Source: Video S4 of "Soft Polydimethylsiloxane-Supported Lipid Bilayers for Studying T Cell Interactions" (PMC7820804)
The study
The authors attach fluid lipid bilayers to soft silicone (PDMS) gels and compare how T cells behave on these and on bilayers supported by rigid glass, looking at surface protein organisation and early calcium signalling.

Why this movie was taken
It is the glass condition, paired with a movie on 4 kPa PDMS. Jurkat T cells expressing signalling-disabled rat CD48 are dropped onto a bilayer carrying its binding partner, the small adhesion protein rCD2; no T cell receptor ligand is present. Left panel: overlay of rCD2-Alexa 647 in the bilayer (blue) and the large phosphatase CD45 on the T cells, labelled with Gap8.3 Fab-Alexa 488 (red). Right: three rows, apparently separate examples, each with rCD2 (blue) beside Fluo-4 (grey), a dye loaded into the cells that brightens when calcium rises. Brightness scaling may differ between panels and frames. The video title gives 37°C. Printed clock 0 to 68 s, about 1 s per frame. Scale bars 5 µm.

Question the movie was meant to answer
How are rCD2 and CD45 distributed where cells meet the bilayer, and does Fluo-4 signal change over time?

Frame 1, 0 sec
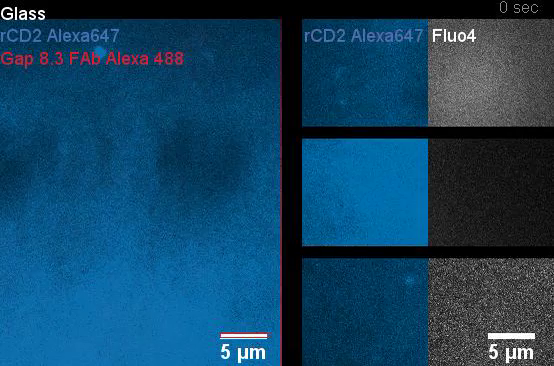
A fluid lipid bilayer on glass stands in for the surface of a partner cell, and its mobile rCD2 is the only protein ligand a landing Jurkat T cell can bind. The Jurkat cell carries rat CD48 that cannot signal, so CD2–CD48 binding should only hold the membranes together. From other work, this small pair spans a gap of roughly 14–15 nm (PMC8488633, PMC7859345). Diffusing rCD2 becomes trapped where it binds, while CD45, whose extracellular domain is 21 nm or longer, tends to be pushed out. Because CD45 is a phosphatase that restrains receptor phosphorylation, its local loss might tip the T cell receptor into signalling even without ligand; calcium release would then brighten Fluo-4.

At this moment most of the bilayer appears to be before contact. The rCD2 is spread diffusely, as expected for unbound protein; its broad gradients and dim patches probably reflect uneven illumination or bilayer coverage. No CD45-labelled membrane is evident at the bilayer. The top calcium example is the exception: a broad Fluo-4 glow lies over a few faint rCD2 spots, so a cell is probably already just above the bilayer and making its first contacts. The middle and bottom Fluo-4 panels show no cell shape, so they give no resting calcium level yet.

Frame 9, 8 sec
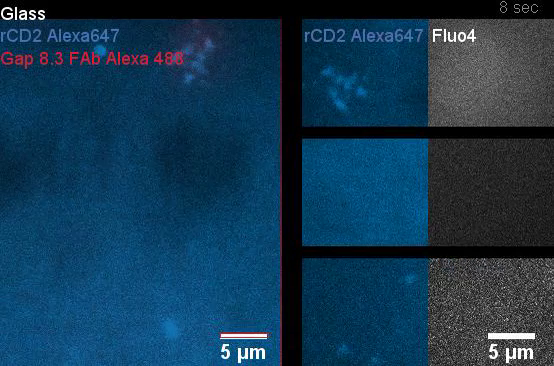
Jurkat cells have begun to touch the bilayer at several separate points, where CD2–CD48 binding traps diffusing rCD2. In the overlay, a faint patch of CD45-bearing membrane arrives by about 3 s, and rCD2 puncta roughly 1 µm across then brighten within it. In the top calcium example, the faint spots strengthen, multiply and start to merge into a cluster about 5 µm wide. Microvilli or small ruffles probably make these contacts, as T cells are known to probe surfaces this way.

CD45 surrounds the puncta as a weak haze but also follows them closely, so there is no exclusion yet. New spots low in the bottom example may be other first contacts; the middle example shows none. A separate rCD2 spot that appears in the overlay carries no CD45, so it is more likely an aggregate than a cell contact.

The top cell's broad Fluo-4 glow drifts down slightly while its contacts grow, so early adhesion has not produced a calcium rise. The bilayer-wide rCD2 dimming is probably bleaching: it also happens in the middle example, where no cell has bound, and the static spots do not fade with it.

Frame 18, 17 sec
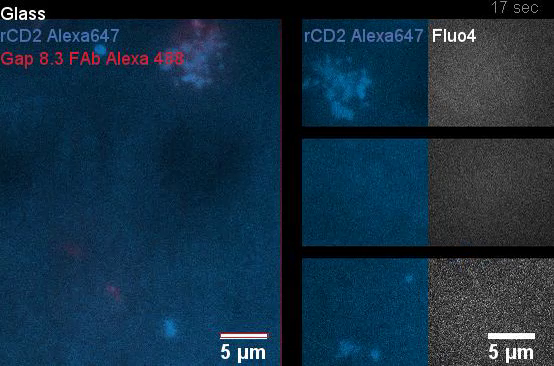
The Jurkat cells are turning scattered first contacts into wider adhesions, as more CD48 comes within reach and captures rCD2 diffusing in from the surrounding bilayer. In the top calcium example, puncta multiply at the edges and join into an irregular network, growing from about 5 to 7 µm across. The overlay cell's patch roughly doubles in width, and the bottom example's lower contacts enlarge more modestly. Binding at one point probably brings neighbouring membrane close enough to bind, while gaps in the network suggest the surface is still ruffled.

CD45 strengthens around and above the overlay cell's rCD2, but they still overlap too much to show exclusion. Elsewhere, two small CD45 spots appear, one from about 13 s and the other from about 17 s, without rCD2 enrichment. They are probably protrusions of one or more newly arriving cells, suggesting that CD45-bearing membrane can approach before detectable rCD2 accumulates.

Fluo-4 over the top cell's growing adhesion falls rather than rises. In the middle example a diffuse glow builds between about 7 and 14 s, more than doubling, and is brightest near the centre of the panel. No contact exists there yet, so this is most likely an out-of-focus cell coming down towards the bilayer, not a calcium response to adhesion.

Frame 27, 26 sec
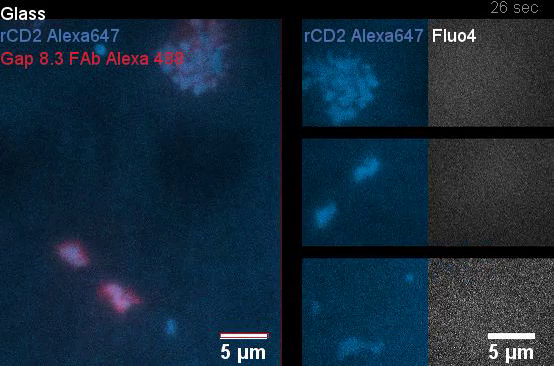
The two small CD45-bearing protrusions now bind the bilayer. They brighten and widen over several seconds, and rCD2 accumulates within them from about 19–20 s, some 3–6 s after CD45, supporting the idea that membrane arrives before enough CD2–CD48 bonds form to trap visible rCD2. CD45 extends beyond each rCD2 core as a rim but remains bright within it, so there is little exclusion yet; the rim may simply be nearby membrane that is not yet bound.

The middle example shows contact formation too: two rCD2 foci, about 7 µm apart, appear near 19–20 s under the earlier diffuse glow and enlarge to 2–3 µm. They could be two protrusions of one cell, which fits an approaching cell.

The older adhesions fill in. In the top example, rCD2 closes many gaps and forms a rounder footprint about 8 µm wide, while the overlay cell's contact also rounds up, with CD45 still interspersed. The bottom example's lower contacts begin to join. Fluo-4 does not rise in any example: the top cell's glow has sunk to about 60% of its starting brightness, through bleaching or a fall from raised calcium on landing, and the middle one is flat. Adhesion therefore spreads without a detectable calcium response.

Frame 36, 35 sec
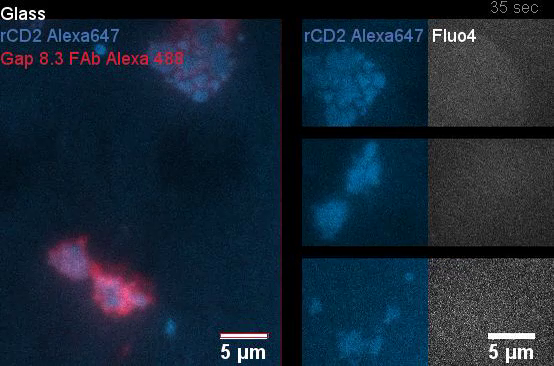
CD45 and rCD2 are now beginning to sort into separate zones in the overlay. In the lower contact, a bright CD45 border thickens around an rCD2-rich core that stays dimmer in CD45. In the older adhesion CD45 starts to mark seams between rounded rCD2 domains about 1 µm across, although the two proteins still partly overlap. This is what size-based exclusion predicts: the short CD2–CD48 bond closes the gap, and bulky CD45 collects in looser membrane. Exclusion remains incomplete, especially in the neighbouring contact, where CD45 still overlaps rCD2. By about 34 s, CD45-bearing membrane bridges these two contacts, so they may belong to one cell.

In the middle calcium example, both adhesions enlarge and approach each other; in the bottom one, another small contact appears near 30 s.

In the top example, Fluo-4 shows a curved cell edge at about 34–35 s, slightly beyond the rCD2 footprint. The signal inside that edge stays level, so the cell body has probably settled closer to the glass rather than raised its calcium. The other two show no clear rise.

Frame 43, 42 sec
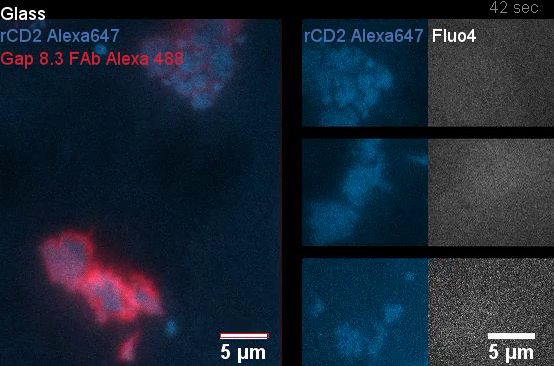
The overlay cell is now separating CD45 from rCD2 more clearly as its adhesions widen. In the lower contact, CD45 falls in the rCD2-rich core while the border around it brightens, so CD45 is really leaving the core and not just being outshone. The neighbouring contact has gained a CD45 border and one small CD45-poor pocket beside it, but most of its interior still holds CD45. In the older adhesion CD45 no longer follows rCD2. This supports size-based exclusion, though an incomplete one. Nearby, another CD45-bearing protrusion strengthens from about 34 s and gathers rCD2 from about 38 s, again consistent with membrane arriving before strong capture.

The middle example's adhesions widen and nearly join, and a thin rCD2 streak appears beside them from about 38 s, probably a new protrusion binding.

The bottom example's lower contacts form a curved band. Fluo-4 over the middle cell has crept up by roughly a third since 36 s, most clearly over the adhesions. This may be an early calcium rise, although the cell settling closer as its contacts grow could contribute. The bottom and top examples show no rise.

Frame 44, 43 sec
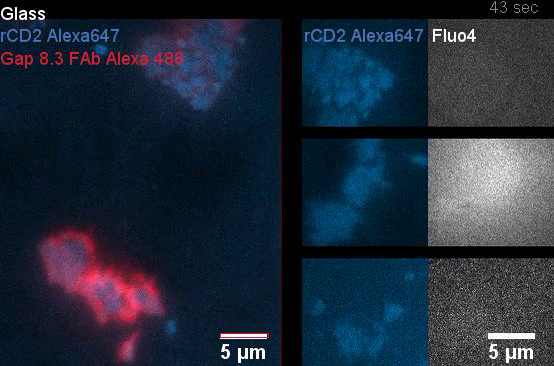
The middle example's Jurkat cell begins a sharp calcium rise: within about a second, Fluo-4 more than doubles, brightest over the upper rCD2 adhesion. It comes on top of the slow creep of the previous 6 s, and about 24 s after the first visible contacts. That adhesion barely changes, so sudden settling or spreading is a poor explanation. The whole panel brightens too, probably because out-of-focus light from the cell body spreads widely; the grain of the image grows only as a truly brighter signal would, so display rescaling is unlikely. A slow climb that turns steep fits calcium release that feeds on itself once enough store channels are open.

With no receptor ligand present, local CD45 loss could let T cell receptors become phosphorylated and trigger IP3-driven release from the endoplasmic reticulum. CD45 is not imaged in this cell, however, and there are rivals. In a closely similar system, nickel-chelating lipids used to tether rCD2 triggered Jurkat calcium by themselves, and CD45 exclusion alone was not sufficient (PMC7859345); how rCD2 is tethered here is not shown. Jurkat cells can also flux calcium spontaneously.

Fluo-4 stays flat in the top and bottom examples. In the overlay, CD45 and rCD2 keep essentially the same partial segregation.

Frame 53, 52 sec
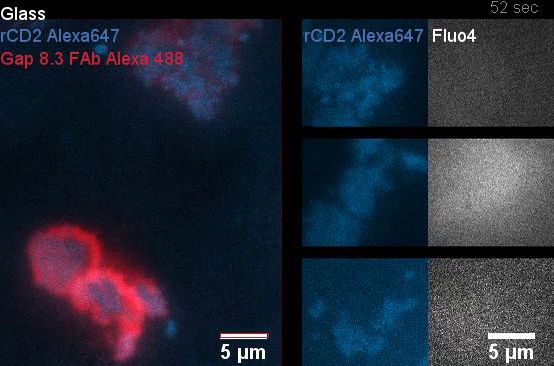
The middle cell's calcium signal peaks at about 44 s, drops by 47 s, recovers slightly by 49–50 s and then holds at more than twice its pre-rise level through 52 s. This fits a burst of store release followed by a maintained elevation, possibly supported by calcium entry. Its two rCD2 adhesions keep widening until only a narrow rCD2-poor seam separates them, so contact growth does not stop when calcium rises.

In the overlay, the rounder lower contact expands to about 7 µm. Its CD45 border is thick on the side facing the neighbouring contact and thin along the free outer edge; the interior holds less CD45 than the border but does not lose what it has. Growth thus seems to carry the border outward. The separate CD45-bearing protrusion joins the neighbouring contact by 48–50 s, suggesting it belonged to that cell. The persistent seam between the two main contacts leaves two abutting cells possible.

The bottom cell extends a side contact from about 46 s and joins its lower adhesions. Its Fluo-4 edges up from about 47 s and is clearly brighter by 51–52 s over the adhesion, which may be the slow start of a calcium rise like the middle cell's creep. The top example stays flat.

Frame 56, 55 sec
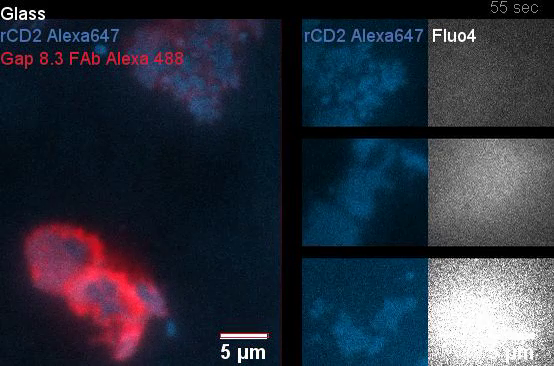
The bottom example's Jurkat cell now turns its slow calcium climb into a steep one. Fluo-4, already creeping up by 52 s, brightens further at 53 s, jumps at 54 s and saturates the display by 55 s, centred over the curved rCD2 adhesion. The adhesion hardly changes over these seconds, so settling is an unlikely cause; a regenerative burst of store release probably is, since IP3 receptors are known to be activated by the calcium they release. The creep before the jump would then be the earlier, smaller releases. Clipping and this panel's stretched contrast hide the true size of the rise.

This cell responds later after its first contacts than the middle one, whose Fluo-4 slowly declines but stays raised. The top cell, despite its broad adhesion, has only begun to edge upwards by 54–55 s, so contact area alone does not set the timing. A chance triggering step or differences between cells could.

In the overlay, the small CD45-poor pocket in the rounder lower contact, beside its thick border, holds about half the CD45 of the surrounding interior. It has been there since about 42 s and contains no extra rCD2, so it is a stable feature and denser rCD2 does not account for it.

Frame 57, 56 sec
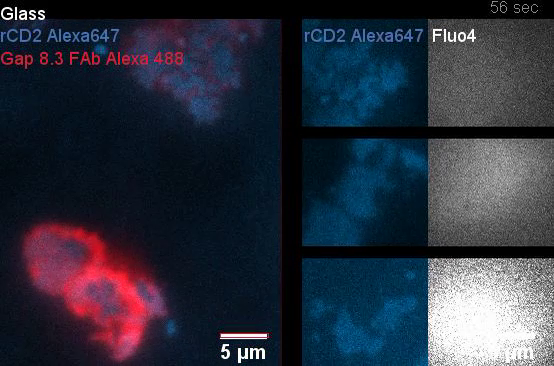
The bottom cell's steep calcium climb appears to have stopped, leaving Fluo-4 high. Its centre remains clipped, but the unclipped glow around it grows no brighter from 55 to 56 s, so calcium release is probably now roughly balanced by pumping back into stores and out of the cell. One second cannot separate a plateau from a peak about to fall. The curved rCD2 adhesion beneath it keeps its shape, again arguing against settling as the cause.

The top cell is now creeping up too: its Fluo-4, at its lowest near 50 s, is about 40% brighter by 56 s, with its largest step so far in the last second and the gain strongest over the adhesion. This resembles the slow climb seen before the steep rises of the other two cells. The middle cell's Fluo-4 stays moderately raised, so the three cells remain out of step. In the overlay, CD45 still borders the CD45-poorer, rCD2-containing cores without any clear further sorting, showing that this partial segregation is stable over a second.

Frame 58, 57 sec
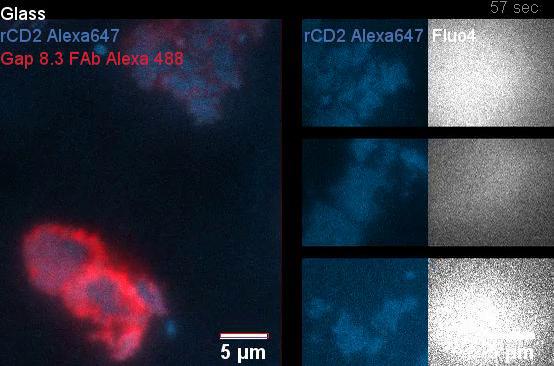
The top example's Jurkat cell now goes into its steep calcium rise, the last of the three to do so. After creeping up over about 5 s, its Fluo-4 more than doubles within one second to a strong glow, brightest over the rCD2 adhesion and fading away from it. The adhesion keeps its outline, so sudden settling is again unlikely, and display rescaling would not create this gradient. A slow climb that turns steep in all three cells fits regenerative store release after a threshold is crossed.

This cell had contacts from the start, so its delay is nearly a minute, against about 24 s in the middle cell. The earlier flat trace was therefore a long delay, not a failure to respond, and probably reflects a chance triggering step.

The middle cell's Fluo-4 dims slightly, continuing its decline, while the bottom cell's stays high. In the overlay, CD45 and rCD2 remain partially segregated; because CD45 is not imaged in the calcium examples, exclusion remains only a plausible trigger.

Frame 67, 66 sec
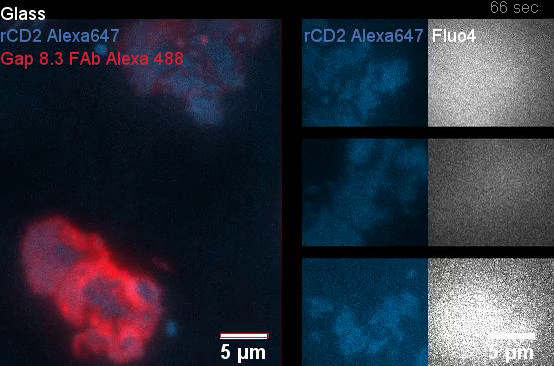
All three calcium cells are now past their first peaks. The top cell's Fluo-4 stays high for about two seconds, then falls steadily to a minimum at 63 s that is still about twice its pre-rise level. This repeats the middle cell's spike and partial drop, as expected if a burst of store release ends and pumps clear calcium while some release or entry continues. From 64 s it climbs again for three seconds, by about a quarter, probably a second, smaller release. The middle cell keeps declining, and the bottom one falls slowly from its clipped peak and then levels off. Their rCD2 adhesions persist, so the falling calcium does not reflect detachment.

In the overlay, the larger lower contact incorporates its side protrusion, whose rCD2 core gains a CD45 border, and its lower extensions round into small ringed cores. New contacts thus repeat the earlier sorting, while CD45 in the main core keeps falling. CD45 thins along the rounder contact's outer edge while remaining dense elsewhere, so the border itself remodels. A new CD45-bearing streak appears beside the larger contact by about 60 s, with a trace of rCD2 from about 63 s. In the older adhesion, CD45 gathers into clearer curved seams and a few spots.

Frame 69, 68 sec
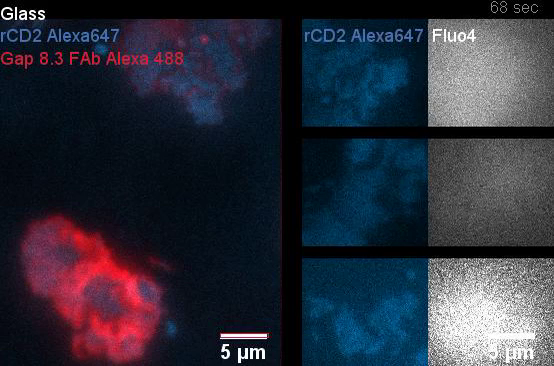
The top cell's second, smaller calcium rise is now passing. Its Fluo-4 eases at 67 and 68 s but remains above the low point at 63 s, so the rebound has lasted about five seconds, a small wave rather than a flicker. The middle cell stays low but above its early background, and the bottom cell remains high and clipped, no longer falling. Release or entry probably still offsets much of the pumping, to a different degree in each cell.

In the overlay, rCD2-rich cores keep their partial CD45 depletion and CD45-rich borders, so the sorting is now close to steady at this timescale. The thin CD45-bearing streak beside the larger lower contact sharpens, and a faint rCD2 line lies within it, so this protrusion is probably just starting to bind, with membrane again leading rCD2 capture.

By the end, all three calcium cells have responded without receptor ligand. That fits CD45 exclusion as a trigger, but does not prove it, because CD45 and calcium were never imaged together here.

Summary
Jurkat T cells stick to the bilayer through CD2–CD48 bonds, which trap diffusing rCD2 and probably hold the membranes too close for bulky CD45 to fit easily. First contacts are small puncta, probably made by microvilli or ruffles: faint in the top calcium example at 0 s, and clear in the overlay by about 8 s. They widen and merge through 26 s. CD45-bearing protrusions also arrive, and rCD2 accumulates inside them a few seconds later. From about 35 s, CD45 sorts into borders and seams around rCD2-rich cores; the cores are CD45-poor but not CD45-free, and new contacts repeat this pattern until 68 s.

Fluo-4 creeps up for several seconds and then jumps at about 43 s (middle), 54–55 s (bottom) and 57 s (top), probably as endoplasmic reticulum stores release calcium. The middle and top signals spike and partly fall, the top with a small second rise at 64–66 s; the bottom declines slowly from a clipped peak. Adhesions persist throughout, so calcium rises without receptor ligand and contact loss does not explain the falls.

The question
The movie answers partly. It shows clearly that rCD2 accumulates where cells bind, in all four examples (26 and 43 s). In the overlay, CD45 first overlaps rCD2, then concentrates around rCD2-rich cores (43, 56, 68 s). In the best core CD45 falls by about 40% between 35 and 66 s while its border brightens; the rounder lower contact shows little loss apart from one pocket, and in the older adhesion CD45 stops following rCD2 without becoming its mirror image. Exclusion is therefore incomplete, and seen in one field. Fluo-4 does change: it rises in all three examples (43, 54–55, 57 s), each jump over a nearly unchanged adhesion. In the middle and top panels the signal grows about threefold, and image grain argues against rescaling; the bottom panel clips, and the top was already glowing at 0 s and had dimmed by 26 s. CD45 and calcium were not imaged together, so the movie cannot show that exclusion causes the rise. In a similar system, nickel-chelating tether lipids triggered calcium and CD45 exclusion alone was not sufficient (PMC7859345).

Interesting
1. Calcium onset does not follow contact area. The top cell's adhesion passed 50 µm² about 20 s before its jump, while the middle cell jumped at about that size, some 24 s after first contact. Triggering may depend on a chance step. Moderately sure for three cells; test by imaging CD45 and calcium together in many cells, with receptor-deficient Jurkats, Lck inhibition and ligand-free or blocked bilayers as controls.

2. Each calcium rise has two stages: about 5–6 s of slow climb, then a jump within a second or two (36–43, 47–55, 51–57 s). Small releases may build until release becomes self-sustaining. Fairly sure of the shape, though settling may add to the middle climb; test with faster imaging and IP3 receptor block.

3. CD45 builds an uneven border. It is dense where the lower contacts face each other but thin along the rounder one's outer edge by 66–68 s, whereas the older adhesion has narrow internal seams. Displaced CD45 may collect where membrane is loose or cells abut. The pattern is clear, the cause a guess; test with membrane dye, gap-height imaging and truncated CD45.

4. CD45-bearing membrane appears about 3–6 s before rCD2 enrichment in four protrusions (from 13, 17, 34 and 60 s). Bond formation, rather than approach, may limit adhesion. Fairly sure of the order, though bright unbound rCD2 could hide the earliest capture; test by varying rCD2 density and binding affinity.

